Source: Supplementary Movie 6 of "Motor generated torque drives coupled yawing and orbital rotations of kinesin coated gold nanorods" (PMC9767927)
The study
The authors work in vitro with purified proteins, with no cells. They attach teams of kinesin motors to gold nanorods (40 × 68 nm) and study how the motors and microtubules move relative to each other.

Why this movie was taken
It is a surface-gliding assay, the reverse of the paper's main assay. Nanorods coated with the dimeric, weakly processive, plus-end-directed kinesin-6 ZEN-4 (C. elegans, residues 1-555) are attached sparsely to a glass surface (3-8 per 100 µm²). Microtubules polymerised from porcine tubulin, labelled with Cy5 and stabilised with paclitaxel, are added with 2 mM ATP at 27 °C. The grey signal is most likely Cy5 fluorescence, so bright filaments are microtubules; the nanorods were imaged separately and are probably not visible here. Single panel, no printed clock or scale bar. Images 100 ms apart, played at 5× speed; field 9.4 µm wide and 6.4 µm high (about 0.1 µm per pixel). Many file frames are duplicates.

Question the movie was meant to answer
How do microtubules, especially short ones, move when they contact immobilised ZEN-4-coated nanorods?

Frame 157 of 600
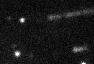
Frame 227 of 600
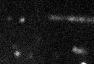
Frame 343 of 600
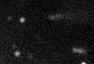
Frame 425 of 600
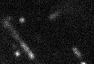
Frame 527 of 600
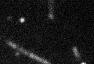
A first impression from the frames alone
Rotation is much more regular than a biased free swivel. Frames: samples about 34 frames apart (154, 188, 223, 257, 291, 325, then 393, 428, 462, 496, 530, 564, 599) show heading slipping by only small amounts each turn, by eye roughly 10-45 degrees and once slightly forward. Using the turn counts in the notes, the mean period is about 3.6 s both before and after the stall at frames 362-377. Inference: a rough drag estimate for a 1.3 µm rod pivoting freely at its end gives a thermal spread of around 100 degrees or more per turn, so the team seems to set the angle stiffly. The viscous torque needed is only a few kT, so regularity is stronger evidence for a motor drive than torque size.

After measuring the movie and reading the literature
Short microtubule turns too evenly for a loose swivel
In 1 of 1 tracked case, a one-micrometre microtubule held near its end by a motor-coated gold rod turned about once every 3.6-4 seconds with its angle varying by only about 16 degrees per turn during steady stretches, whereas a freely swivelling rod of that size should vary by 170 degrees or more; what holds the angle (motor stiffness or friction) was not tested.

The decisive control, the same filament without ATP or in ADP or AMP-PNP, does not exist in the available movies. What follows is one filament in one movie.

A short microtubule caught near one end by a nanorod carrying kinesin-6 motors turns counter-clockwise for a minute. The first reader noticed that it returns to almost the same heading each turn and argued that this is too regular for a loose swivel. Full-rate tracking supports that, with corrections.

Two angle estimators agree to 2.6 degrees and count 14.9 turns. The period is 3.97, 3.76 and 3.57 s in three steady stretches, so it shortens slightly rather than staying at 3.6 s. After one turn's time the heading spreads by about 16 degrees in the two long stretches; pooling all frames after 46, with a stall and a stumble, gives 36-37 degrees. The steady stretches hold only five to six turns each.

A free pivot would be much noisier. The rod is about 1.0-1.1 um long, and textbook drag including a nearby wall predicts 170-490 degrees per turn. Simulated movies put through the same tracker show that such jitter would be seen: 28-41% of frames would step backwards, against 4-5% here. With angular diffusion of 0.1 rad2/s or more, 0 of 400 runs at each value matched the later stretch, while free swivelling needs about 1 to 10. Free swivelling is therefore excluded for this filament.

Why it is so steady is inferred. The simplest account is that several motors hold the end at once and their stepping sets the angle. The heading also holds still during stalls, and walking nanorods would complete a yaw in about 3.4 s, give or take 1 s, a loose agreement. Friction in the joint would reduce wandering as well and is not ruled out. A long microtubule pivoting nearby wanders at about its free-swivel rate, but equally at the same rate as the short one, so it cannot decide between these readings.

The source's Fig. 6c plots this same trace, so the regularity is already in print; the text reports only unidirectional rotation, in 4 plus 4 microtubules. The nearest independent paper measured rotational noise for the same ZEN-4 dimer on beads around microtubules. What is left as new is modest: a noise figure for one end-held microtubule and a test showing that a free swivel cannot produce it.

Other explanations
1. Biased FREE swivel. Predicts 170-490 deg per turn and about 30-40% backward frames; observed about 16 (36-37 pooled) and 4-5%. Rejected, <3%.
2. Tracker smoothing or exposure averaging hides jitter. Synthetic rods with 20 substeps per exposure still show it. Rejected, <2%.
3. High friction in the motor joint or against the surface, rather than elastic stiffness. D of 0.004-0.04 would imply drag torque of roughly 200-2000 pN nm (inferred from kT/D), which a team of motors might supply at the lower end. Bulk viscosity is an unlikely cause: no crowding agent is listed in the gliding Methods. Not excluded, 20%.
4. Spiral gliding on a motor carpet (PMC12056559, simulated). Needs many surface motors and a bent filament; nanorods are sparse and the rod looks straight at this resolution. 3%.
5. Surface landscape or second attachment fixing phase. Binned speed runs from 82 to 120 deg/s with angle and the stalls lie near 56 and 170 deg, in the slower half; but the first harmonic is 2 deg/s before and 14 deg/s after the stall. May explain pauses, not the steady turning.
6. Independent Poisson steps: 2-deg steps give 27 deg per turn, 24-deg steps 93. About 16 deg fits small averaged increments; the pooled 36-37 deg does not favour them. Steps are not resolved.

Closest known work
PMC9767927 (source, opened): the same filament and angle trace, without noise analysis or swivel test.
PMC7876049 (nearest independent paper, opened): same ZEN-4 1-555 dimer; bead teams rotate helically at 0.37 rev/s, with angular diffusion and immobile modes analysed. Same: team-driven rotation with pauses and measured noise. Differs: roll of a bead around a microtubule, not yaw of a microtubule about its end.
PMC6904222 (opened): kinesin-1 teams give smooth gliding; translation, not rotation.
PMC12056559 (opened): simulated pinned filaments on a motor carpet; different mechanism.
PMC7244531 (abstract only): kinesin-14 torque between microtubules.
Memory lead, not opened: Hunt and Howard 1993, one kinesin lets a microtubule swivel; not returned by search.
LEFT AS NEW: a number for the angular noise of this one filament and the demonstration that free swivelling cannot give it.

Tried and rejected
First pivot fit by ray contrast failed (edge of search range); replaced by a circle fit to the centroid orbit. Duplicates: none. Phase-locked speed: inconsistent between stretches. Discrete steps: not resolvable with 2-3 deg noise at 10 frames/s. Long microtubule as a free-swivel control: its D (0.01-0.04, with one detrending-limited value of 0.0003) mostly overlaps the free prediction of 0.014-0.077, but its far end leaves the field and it drifts about 100 deg in the same direction as the short one, so the earlier claim that loose and stiff holding coexist is withdrawn. Intensity falls, consistent with bleaching.

